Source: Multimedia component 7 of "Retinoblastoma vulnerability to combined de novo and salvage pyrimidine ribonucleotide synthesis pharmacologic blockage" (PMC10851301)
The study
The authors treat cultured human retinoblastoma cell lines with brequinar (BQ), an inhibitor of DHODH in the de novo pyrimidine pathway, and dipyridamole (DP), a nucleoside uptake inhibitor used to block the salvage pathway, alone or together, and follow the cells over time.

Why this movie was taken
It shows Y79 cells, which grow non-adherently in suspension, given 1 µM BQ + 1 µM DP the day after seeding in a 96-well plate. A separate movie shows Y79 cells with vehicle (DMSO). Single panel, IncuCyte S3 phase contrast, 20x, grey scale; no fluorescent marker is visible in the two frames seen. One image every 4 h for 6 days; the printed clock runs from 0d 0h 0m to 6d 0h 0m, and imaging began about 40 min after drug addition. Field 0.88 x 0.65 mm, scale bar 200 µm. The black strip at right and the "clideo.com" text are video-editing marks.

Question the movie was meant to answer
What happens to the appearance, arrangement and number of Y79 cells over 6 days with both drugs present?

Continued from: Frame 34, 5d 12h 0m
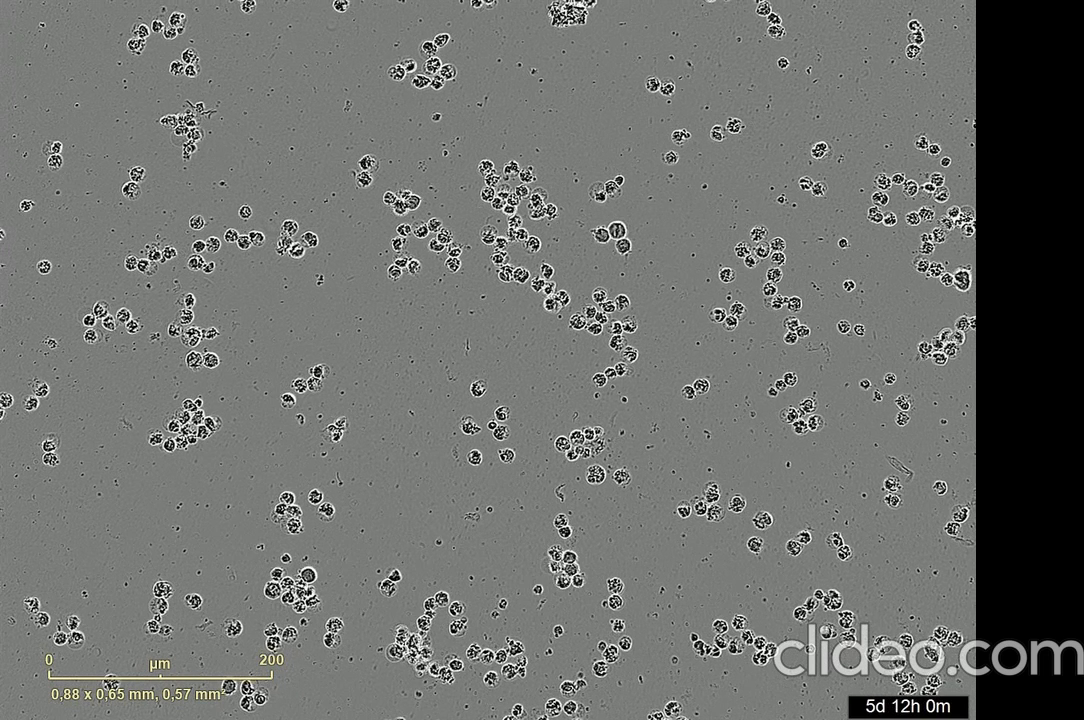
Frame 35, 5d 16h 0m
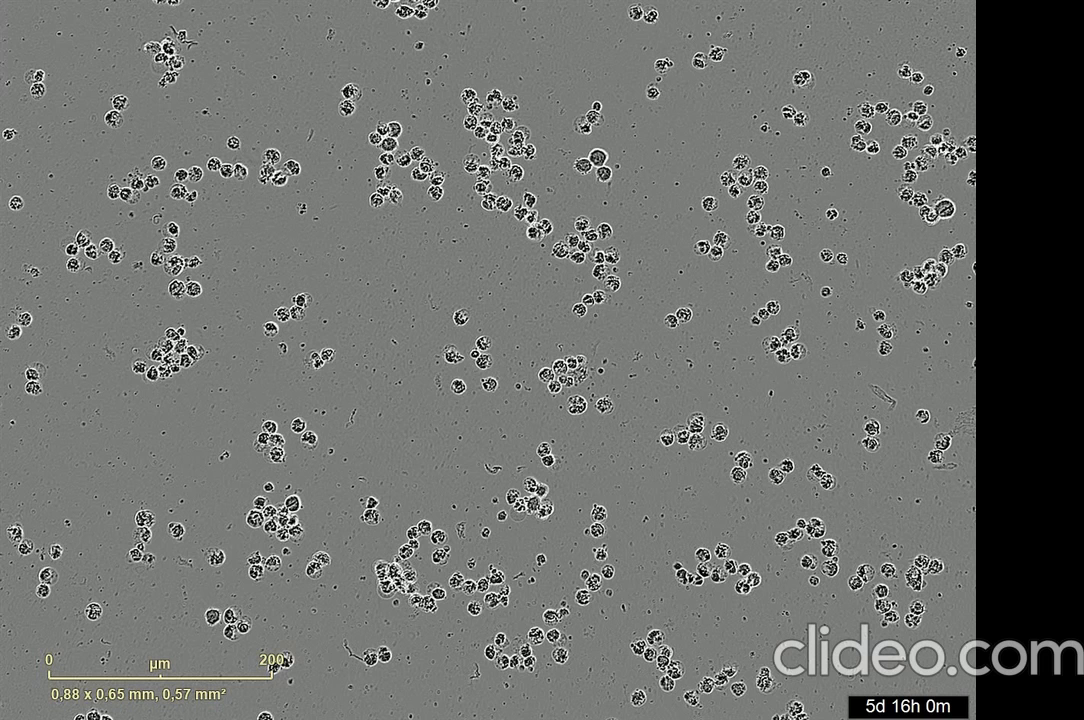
The Y79 population stays almost inert, with most blebbed cells keeping their form and neighbours, as expected if they are dead or no longer driving their cortex. A few cells can still change volume or shape, and two have just recovered.

The dark, knobbly cell near the right edge is again a large, bright-rimmed sphere, and the coarse cell left of the central assembly is once more smooth and evenly grey beside its grey neighbour. Recovery from blebbing explains both; swelling through a leaky membrane could mimic the first but would hardly restore an even grey cell in the second.

In the cluster near the scale-bar end, the clear-rimmed sphere now has a thin oblique line across it, and the right-edge sphere shows a similar line. Late cleavage would look like this, but so would a membrane fold, a lobed nucleus or two overlapping bodies, and separate daughters are not visible. The trio's large cell has lost its distinct dark band without dividing, further weakening mitosis there.

The population has not expanded since about 2d. Lasting proliferation failure remains consistent with pyrimidine limitation, though untested here.

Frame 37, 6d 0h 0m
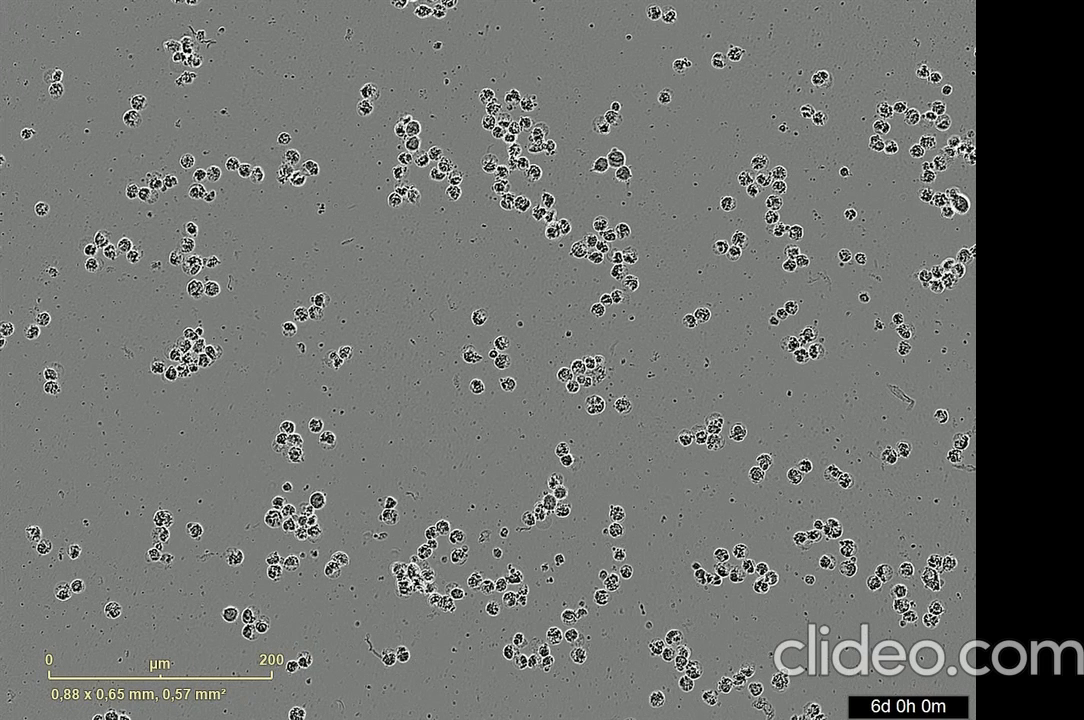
The Y79 population ends the six days as mostly inert, blebbed bodies, with a few cells still able to change shape. Near the right edge, the bright-rimmed sphere became coarser and then drew out into a smooth pear shape. Such repeated reshaping favours a living cell with a working cortex over simple leakage, though I cannot exclude a late bleb. Two grey cells left of the central assembly also persist.

In the cluster near the scale-bar end, the sphere with the oblique line is one smooth, undivided cell, so that line was not a late cleavage. The trio's large cell shows its dark band again without dividing, making a fold or vacuole edge likelier than a metaphase plate. The group below the centre has unfolded into a column containing one evenly grey cell, perhaps by passive drift.

Over 144 h, most cells first divided about once and remodelled their contacts, then stopped multiplying at about 2d as they rounded, blebbed and ballooned one by one. Pyrimidine starvation stalling S phase once reserves ran out would explain this, but a direct test needs nucleotide measurements and uridine rescue.

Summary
Y79 cells need pyrimidines from DHODH-dependent synthesis or uridine salvage for RNA, DNA, glycans and membrane lipids, and this treatment is meant to restrict both. The response has a delay. For the first day the cells still controlled their cortex and adhesion: scattered, knobbly beads compacted into smooth, winding chains. Most also divided about once: of nine lone cells followed, eight were doublets by 12 h and the ninth by 28 h, although the 4 h gaps hid cleavage. The followed doublets then enlarged but did not become fours. From about 1d 20h small apoptosis-like bodies appeared; between 2d 0h and 2d 12h cells rounded, loosened their contacts and turned knobbly, and clear-rimmed balloons became common. The last compacted chains separated by about 3d 16h, and from 4d the field was almost still, with a few cells changing shape to the end. One division on existing nucleotide, then stalled replication, cell-by-cell apoptosis and membrane failure would explain this order, but nucleotides, DNA synthesis and death markers were not measured. In other cancer cells, DHODH inhibition causes replication stress and cell-cycle arrest (PMC7007433), and adding dipyridamole makes it lethal to leukaemia cells (PMC7957697).

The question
Largely answered. Appearance: smooth, adherent cells (1d 0h) became rounded, blebbed and partly ballooned (2d 12h) and almost uniformly coarse (3d 20h to 6d 0h). Arrangement: cells joined into compact chains, then separated into loose strings of beads and never built large clumps. Number: it rose by roughly a third to a half by 2d, from hand counts in fixed regions, and then stopped. The DMSO movie shows what is missing. Its cells start denser, equally knobbly, and smooth out in the same way, and cell-covered area grows at a similar pace for two days (about 1.5-fold, against 1.45-fold with drugs). It then keeps growing to about 2.8-fold as thick clumps at 6d, while the treated area falls back to about 1.2-fold as cells shrink. The drugs therefore spare early growth, compaction and the first division, and block later expansion. Counts are approximate because cells overlap, and dead bodies stay in place, so number overstates living cells. Each drug's contribution needs single-drug treatments.

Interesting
1. Treated cells divided about once, enlarged, then stopped, while some doublets in DMSO became fours by about 2d. I am fairly sure of the stop, less of its phase: DHODH knockdown arrests one neuroblastoma line in S phase and another in G1 (PMC9798925). Test: EdU and FUCCI, with uridine added at different times, bypassing the dipyridamole-blocked transporter if necessary.

2. A few large cells held out for days, roughening and smoothing repeatedly: one near the right edge, a trio, and a pair left of the central assembly. Three of the large cells showed a dark line that came and went without division. Survival is probable; a lobed nucleus, membrane fold or failed cytokinesis is a guess. Test: histone reporter, then washout and regrowth.

3. Blebbing reversed easily on day one, with or without drug, but mostly persisted after day three, and blebbed groups then kept their layout to 6d. Cells may lose the ability to restore their cortex before they die, and without phagocytes nothing clears them. I am fairly sure of the pattern, not the cause. Test: annexin V with a membrane-impermeant dye to find the point of no return, and caspase inhibition to ask whether ballooning follows apoptosis.

